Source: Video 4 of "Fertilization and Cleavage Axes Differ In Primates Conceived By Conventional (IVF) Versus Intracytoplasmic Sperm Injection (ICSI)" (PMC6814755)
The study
The authors film macaque and baboon eggs fertilized by conventional IVF or by ICSI (one sperm injected into the egg), and ask how pronuclear position, polar bodies and sperm entry site relate to the first cleavage plane.

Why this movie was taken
It follows one living ICSI zygote towards first cleavage. Hoffman modulation contrast, x20, unstained; grey shading is optical relief, not a marker. Single panel, 14 selected frames; the Video 4 text says they come from a 24 h recording imaged every 10 min, so gaps between frames may be uneven. No clock or scale bar is visible in the two frames seen. Printed labels: MPn, male pronucleus; 1st Pb and 2nd Pb, polar bodies; Cleavage, furrow. The text also mentions FPn, female pronucleus (pink arrow).

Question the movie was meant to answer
How are the pronuclei positioned in the zygote, and where does the first cleavage furrow start and run relative to them and the polar bodies?

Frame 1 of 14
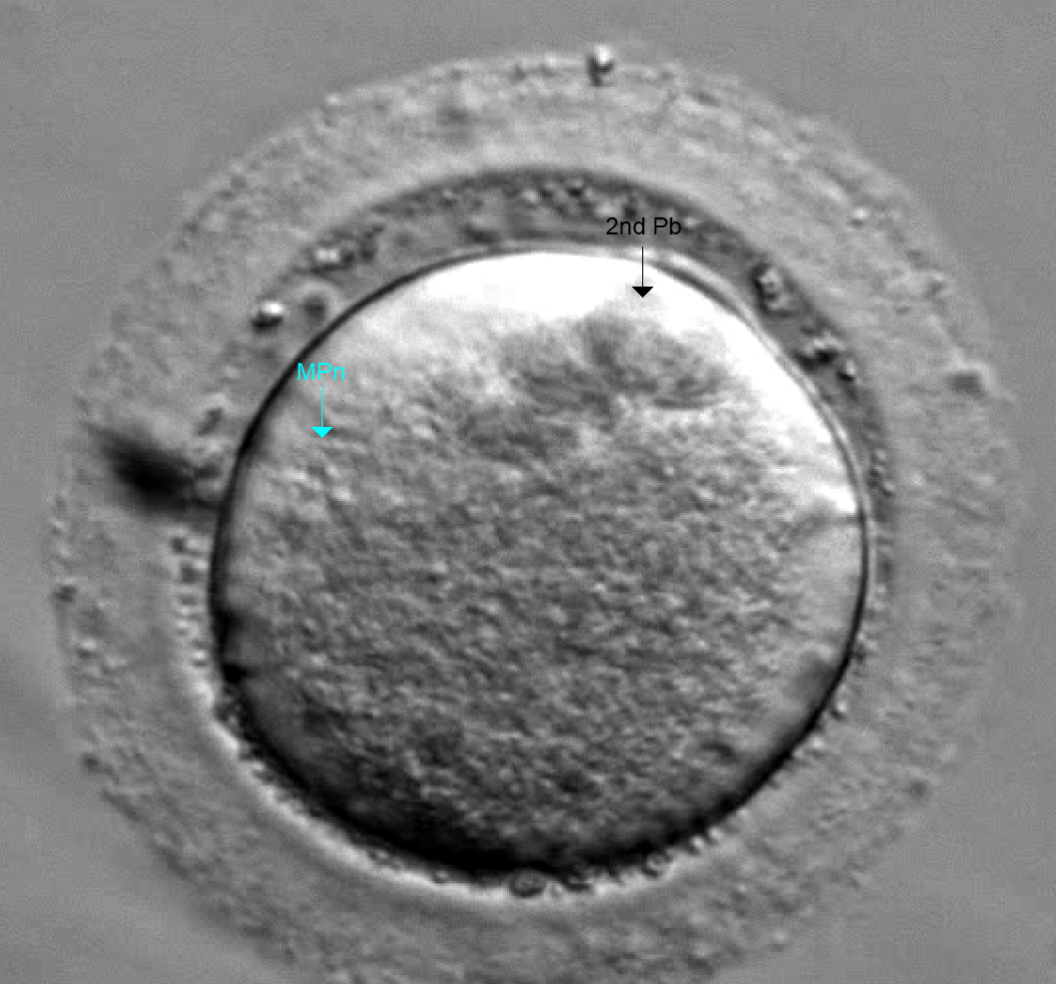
This is a macaque zygote, a single cell inside its thick glycoprotein coat, the zona pellucida. From other work, sperm-delivered PLCζ normally triggers calcium oscillations that release the egg from meiosis II, so it expels a second polar body. The remaining maternal chromosomes form the female pronucleus, while sperm chromatin decondenses into the male one. In primates the sperm also brings the centriole that organises a microtubule aster, along which dynein draws the pronuclei together. Their envelopes then break down, a spindle assembles, and its position tells cortical actomyosin where to constrict. ICSI skips sperm binding and fusion, placing the sperm directly in the cytoplasm, so the movie can ask whether the pronuclei and polar bodies predict the first furrow.

Here the zygote is still one rounded, undivided cell. Its granular, organelle-rich cytoplasm fills the centre, with a smoother, probably organelle-poor rim widest near the labelled second polar body, although the oblique relief exaggerates that rim. The authors mark the male pronucleus off-centre, near the cortex, but I cannot resolve an envelope or nucleoli there, so it may be small or out of focus. The second polar body label implies meiosis is finished, though its outline is indistinct. No female pronucleus is marked, so pronuclear meeting cannot yet be judged.

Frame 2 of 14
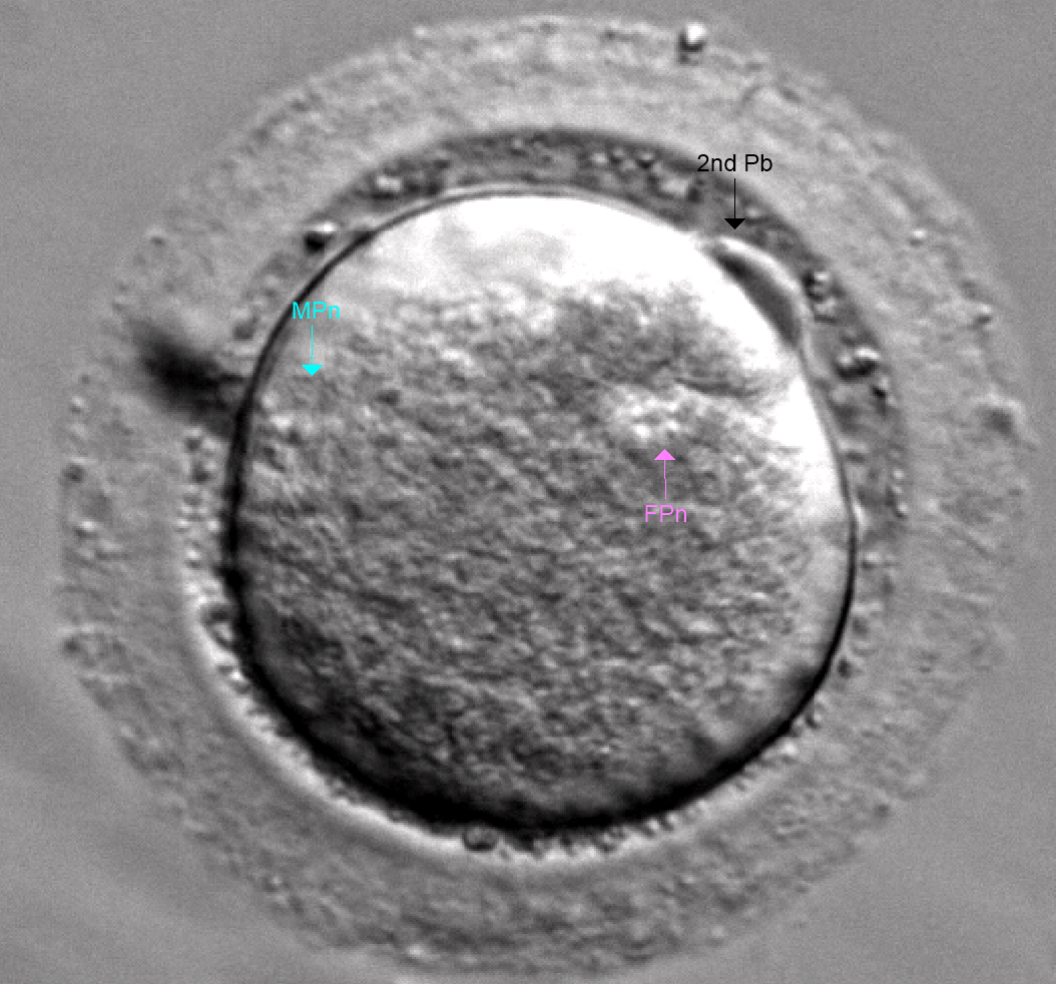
The zygote's maternal side is now recognisable as the product of a completed meiosis II: a lens-shaped second polar body sits in the space under the zona, and the authors mark the female pronucleus in the granular cytoplasm beneath it. That pairing is expected, because the chromosomes left in the egg re-form a nucleus close to where their sisters were expelled. The polar body is probably not newly expelled. The curved contour seen through the egg below it, probably its lower edge, was already there in frame 1, when the egg's rim covered more of it. More of the polar body is now exposed as that rim has drawn back.

The female pronucleus appears as a pebbly patch without a clear envelope, about a quarter of a cell diameter inside the cortex, so it may already be moving inward. The male pronucleus remains marked near the cortex roughly half a cell diameter away, so the two have not met. The zona turned along with the egg, by about ten degrees, so most of the labels' small shifts are not pronuclear migration.

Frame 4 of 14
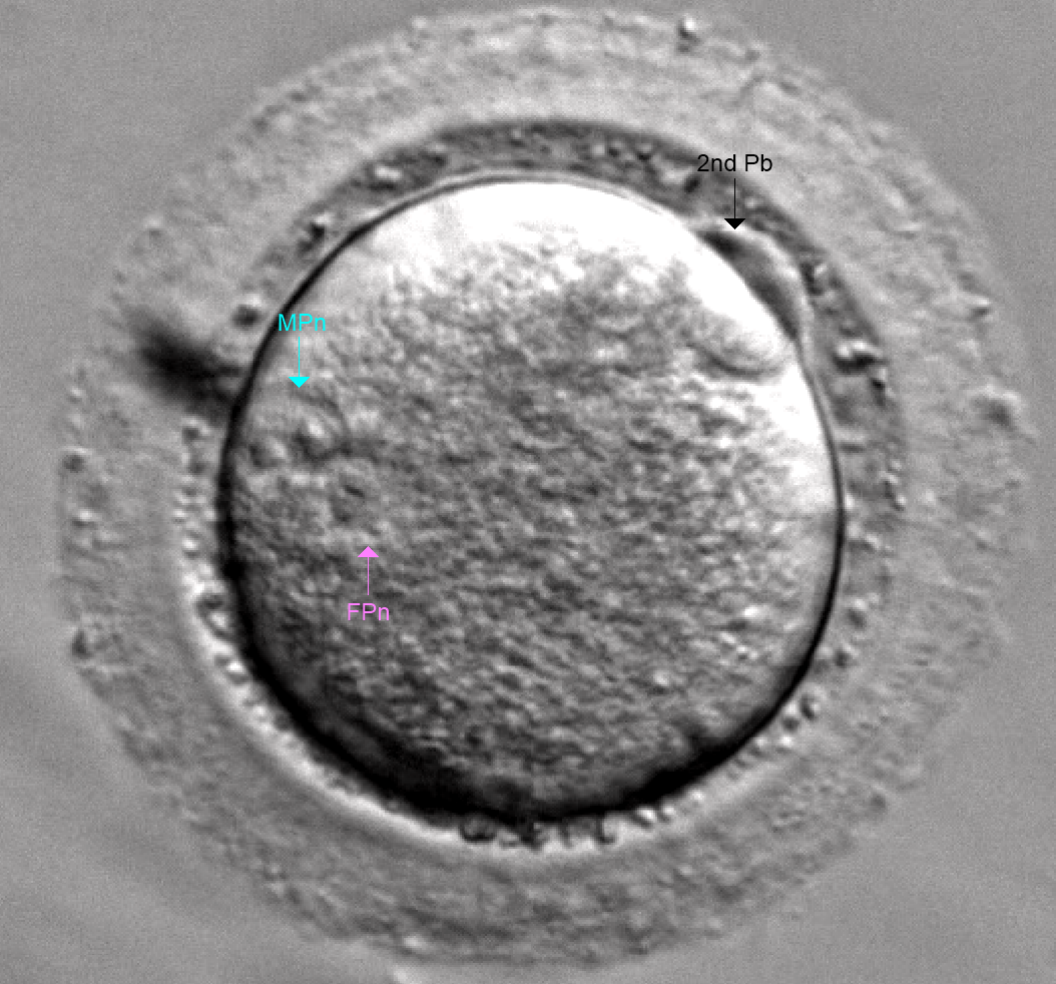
The female pronucleus has crossed the zygote to reach the male: it left the cytoplasm beneath the second polar body, travelled more than a third of a cell diameter, then covered a shorter final stretch. It now lies almost against the male pronucleus, which has stayed near the cortex, so the female did nearly all the travelling and the pair has met well off-centre. That one-sided approach fits a sperm aster whose microtubules reach across the egg, with dynein on the female envelope hauling it toward the sperm centrosome. The aster and motors are not visible here, and uneven frame gaps prevent a speed estimate.

Both nuclei are becoming easier to recognise. A curved edge, probably envelope, and small round bodies, probably nucleolar precursors, now show where the pronuclei lie. The curved contour beneath the polar body stayed behind, so it is not the female pronucleus. Frame 2's suggestion that she was already moving inward is strengthened.

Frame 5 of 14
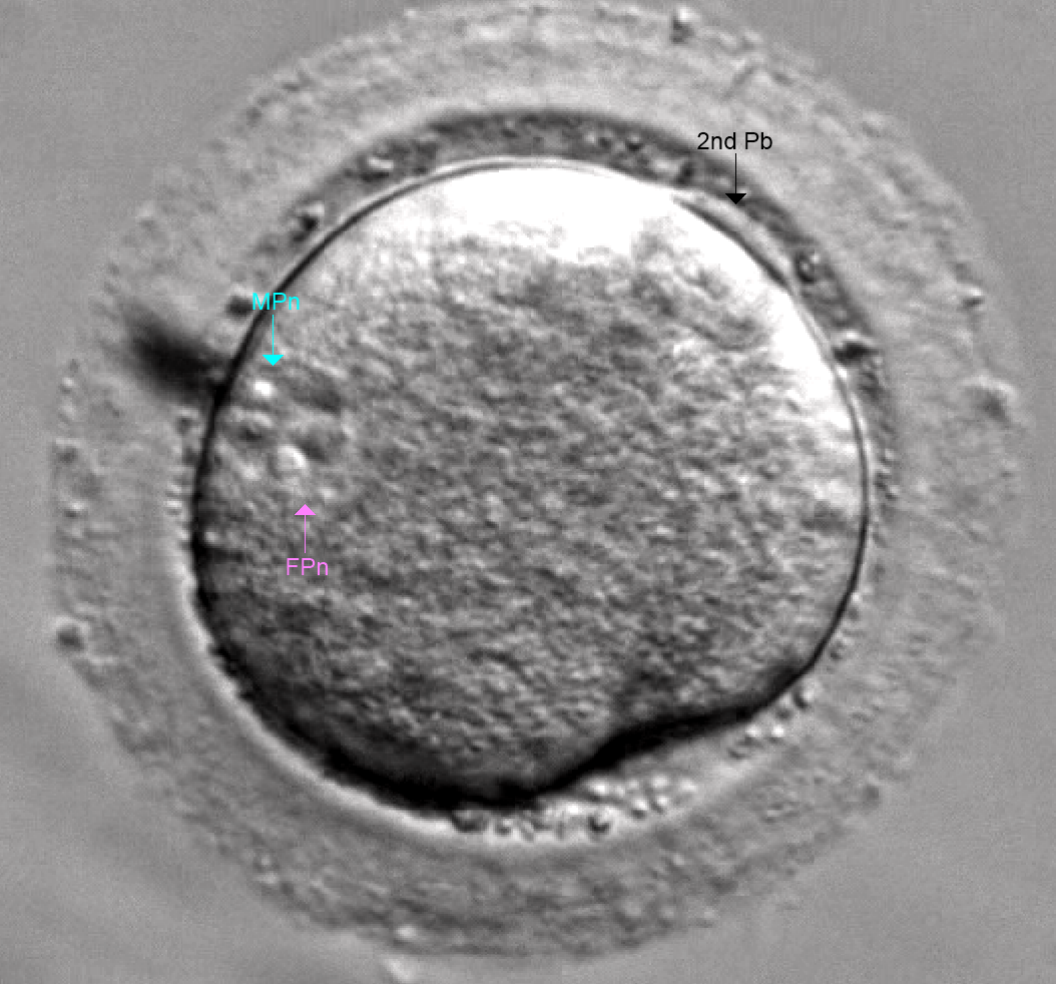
The zygote's cortex is deforming while its pronuclei are still intact. The far side of the cell from the pronuclei, well away from the second polar body, has flattened into a shallow dent, opening space beneath the zona there. The cell has meanwhile widened, closing the gap on its flanks, as expected if displaced cytoplasm keeps its volume. Regional actomyosin tension could do this, though a bulky neighbour out of focus, such as the first polar body, could also push in. In mouse zygotes, similar rounder-distorted-rounder shape changes occur during interphase [PMC8713988]. This is probably not cleavage: both pronuclei remain marked, and a true furrow normally follows envelope breakdown and spindle assembly.

The female pronucleus has closed a little more on the male, and the pair now sits even nearer the cortex, with clearer round bodies, probably nucleolar precursors. Centration has therefore not begun. The second polar body shows only about half its former width, yet its outer edge has stayed in place under the zona. The widened egg's rim has moved out across it, so the polar body is mostly covered, not flattened.

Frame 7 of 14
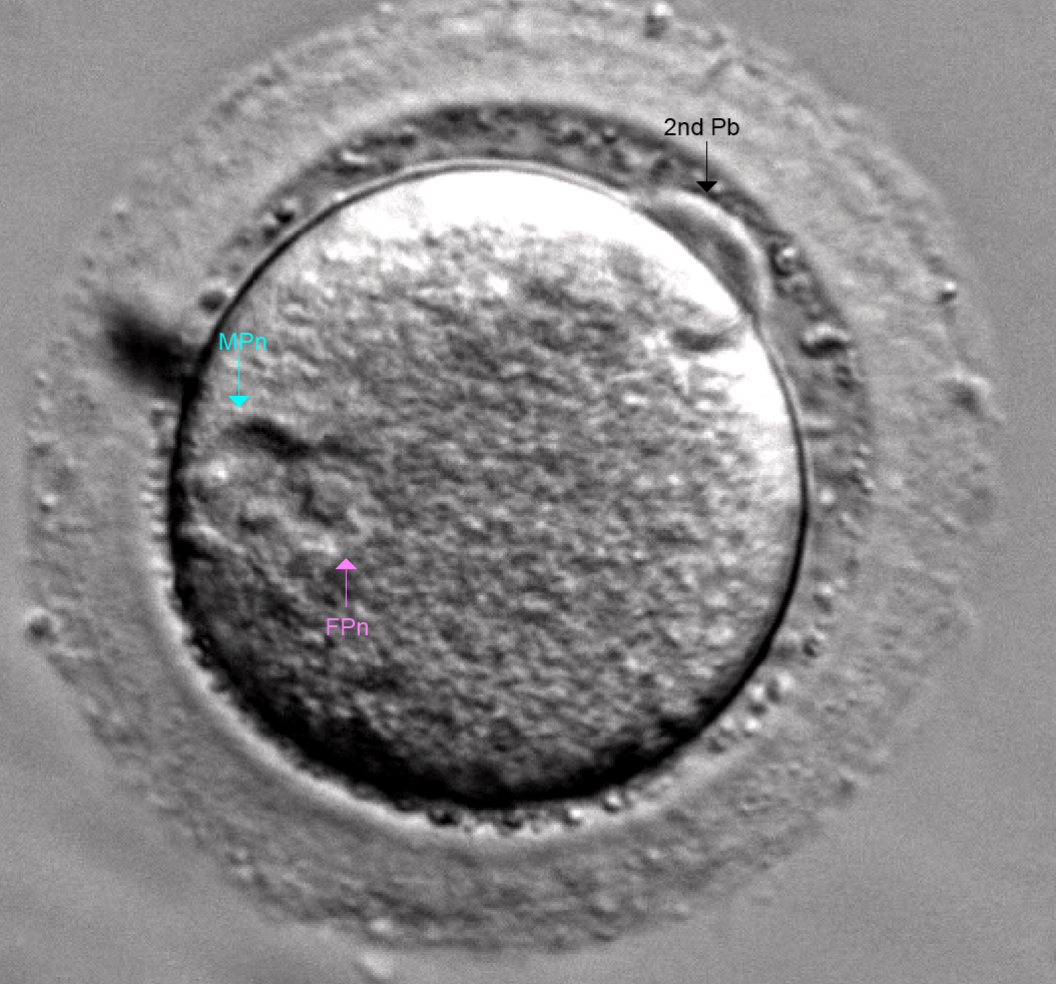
The zygote has relaxed back into a near-sphere without dividing, so the dent was a reversible deformation. It smoothed out early, and the cell narrowed again, reopening the space under the zona on the flank. The second polar body looks like a plump lens again, but its outer edge against the zona hardly moved. The egg's rim drew back from over it, so it was uncovered more than re-inflated. Relaxation of local actomyosin tension would explain the egg's recovery, though I still cannot exclude an outside push.

The pronuclei now occupy a larger area with stronger edge relief, and their paired labels have spread apart. They are probably swelling as nuclear import fills them and chromatin decondenses, although clearer focus could contribute. The female side now reaches deeper into the cytoplasm, turning the pair's axis oblique to the cortex, and the pair has shifted slightly away from the second polar body, which stayed fixed relative to the zona. The male side remains cortical. Aster forces or cytoplasmic flow could turn the pair, but full centration has not occurred, and nothing here shows envelope breakdown.

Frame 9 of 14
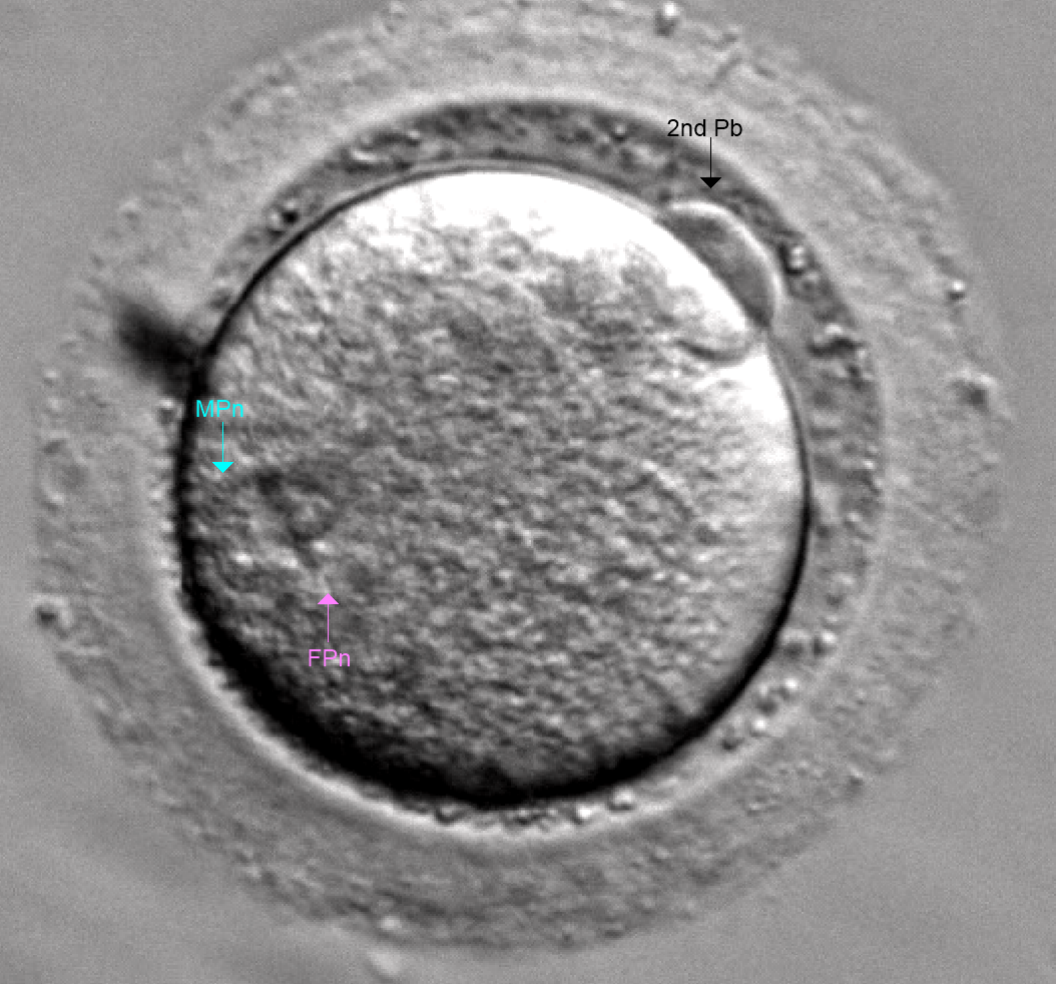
The zygote is still carrying its pronuclei as a cortical pair, and they drift further from the second polar body. The male label and the visible nuclear edge beneath it slide along the cortex, and the female follows with a smaller net shift. The polar body keeps its place against the zona and the cell outline is steady, so this is probably movement through the cytoplasm, not rotation of the whole egg. Aster microtubules pulling on the cortex, or cytoplasmic flow, could produce it. The pair gets no closer to the cell centre, so centration has still not begun.

The strong nuclear edge fades, while one round body, probably a nucleolar precursor, is briefly clear and then faint. This could be focus drift or the approach of envelope breakdown, but both pronuclei remain marked, and breakdown is not shown. Frame 7's swelling now looks less certain, since that edge relief was short-lived. No furrow has appeared.

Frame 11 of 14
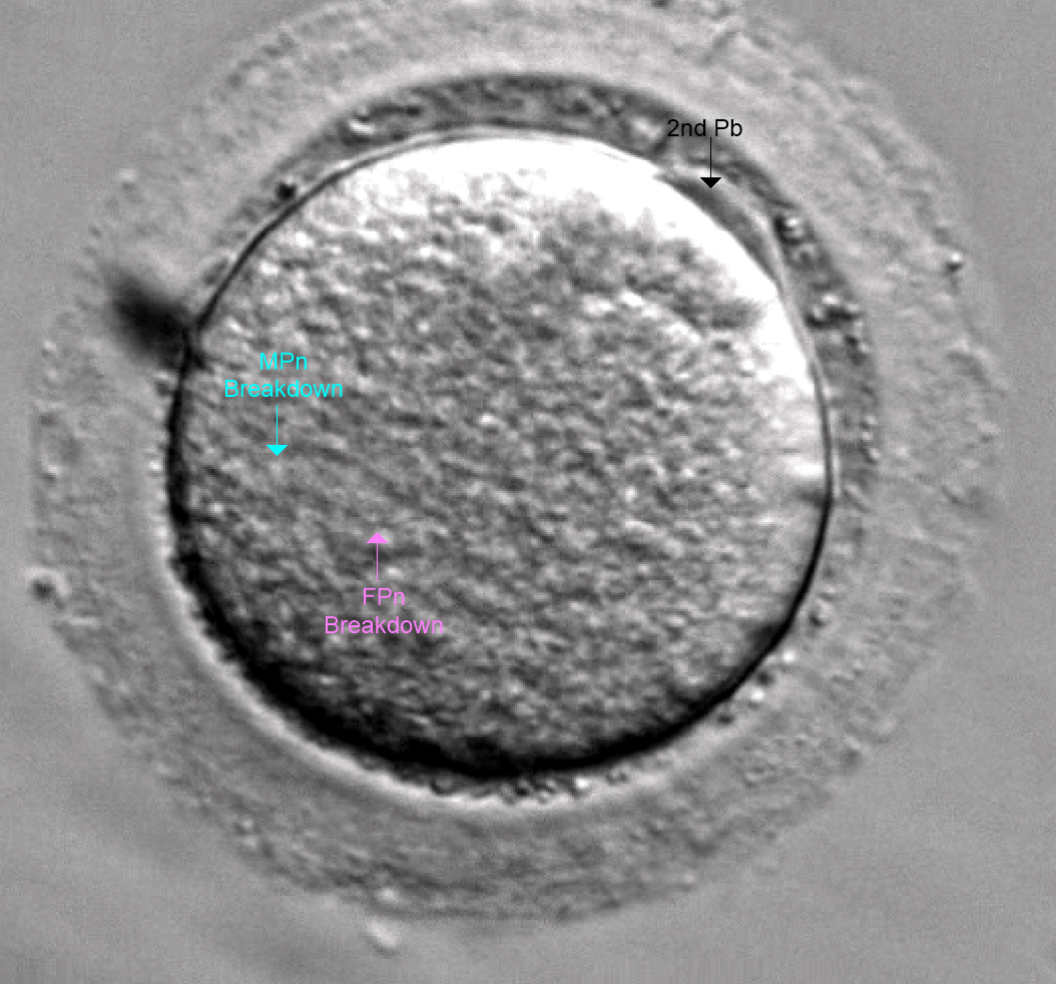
The zygote has entered its first mitosis: the authors mark breakdown of the female pronuclear envelope first, while the male is still marked intact, then both. In agreement, the last nuclear edge and round bodies dissolve into evenly granular cytoplasm. From other work, CDK1 phosphorylates lamins and nuclear pore proteins to dismantle the envelopes, freeing the condensed chromosomes for microtubules to capture. The fading seen in frame 9 was therefore probably the approach to breakdown, though focus may have contributed.

The marked sites shifted inward by about a tenth of a cell diameter as the female envelope broke down, a partial step toward centration, so the chromosomes are released still well off-centre, about halfway from the cell's centre to its surface. The spindle presumably assembles near there, but it is not visible.

The zygote's outline widens as the envelopes go, narrowing the space on its flank, this time without an obvious dent. Mouse zygotes also show small changes in cross-section around envelope breakdown [PMC8713988]. The widening rim again covers much of the second polar body, which looks like a thin sliver although its outer edge has not moved. No furrow has formed.

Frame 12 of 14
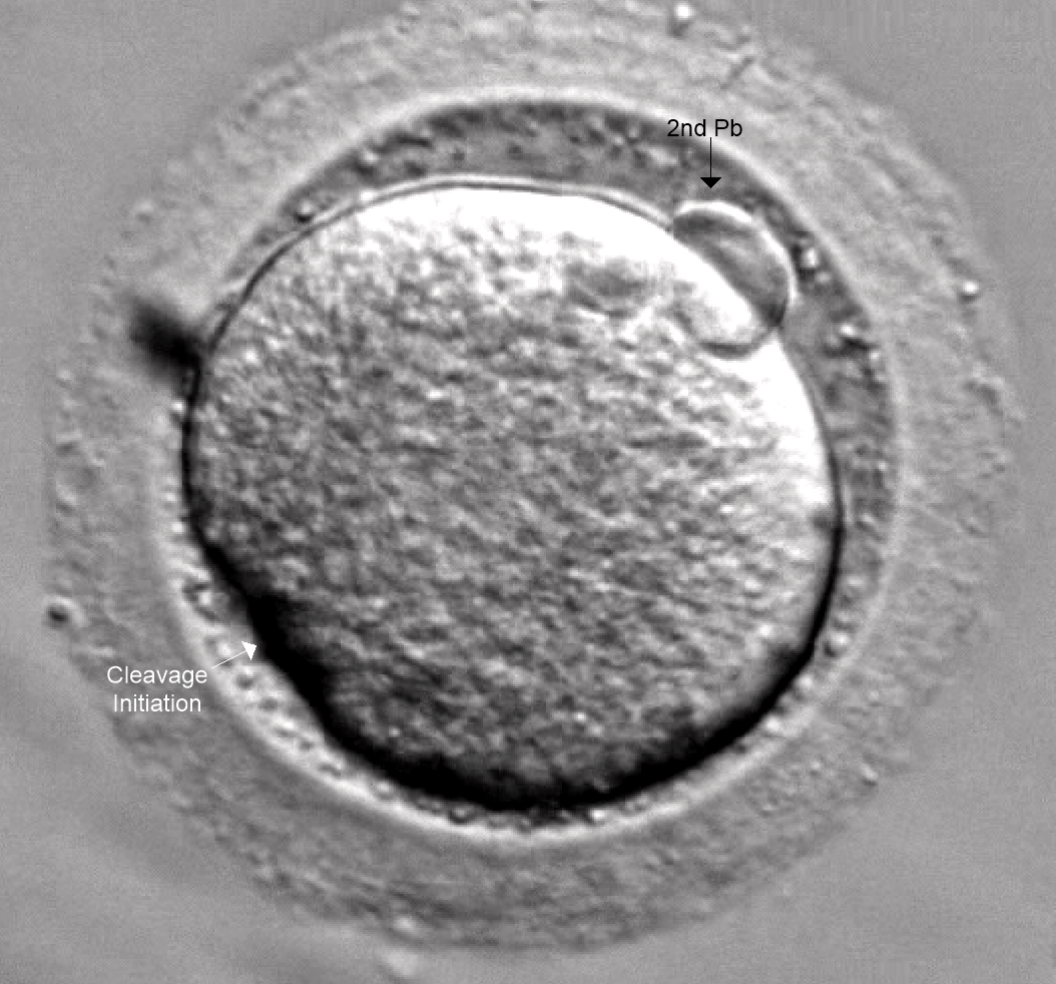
The zygote is starting cytokinesis, and it does so from one side. The cortex on the side where the pronuclei broke down flattens into a shallow indentation that the authors mark as cleavage initiation. It lies about a quarter of a cell diameter from both pronuclear marks and almost opposite the second polar body. Those marks touch the pair's edges, so they cannot settle which was closer, but the male lay nearer the surface, and the authors' caption places the start near the formerly intact male pronucleus. In other animal cells, the anaphase spindle localises RhoA activation by Ect2 to the nearby cortex, assembling contractile actomyosin; in human cells, placing Ect2 on one patch of membrane can produce a one-sided furrow [PMC5177604]. A spindle still off-centre would probably trigger the nearest cortex first, though neither spindle nor chromosome separation is visible.

Frame 5's dent was reversible and on the side away from the pronuclei; this one follows envelope breakdown on their side, favouring a true furrow. It is still too shallow to show the division plane.

As the egg draws in, space opens beneath the zona and its rim retreats from over the second polar body, which now shows as a plump dome with its rounded edge overlapping the egg. The dome's outer edge has not moved, so it has been uncovered, not re-inflated.

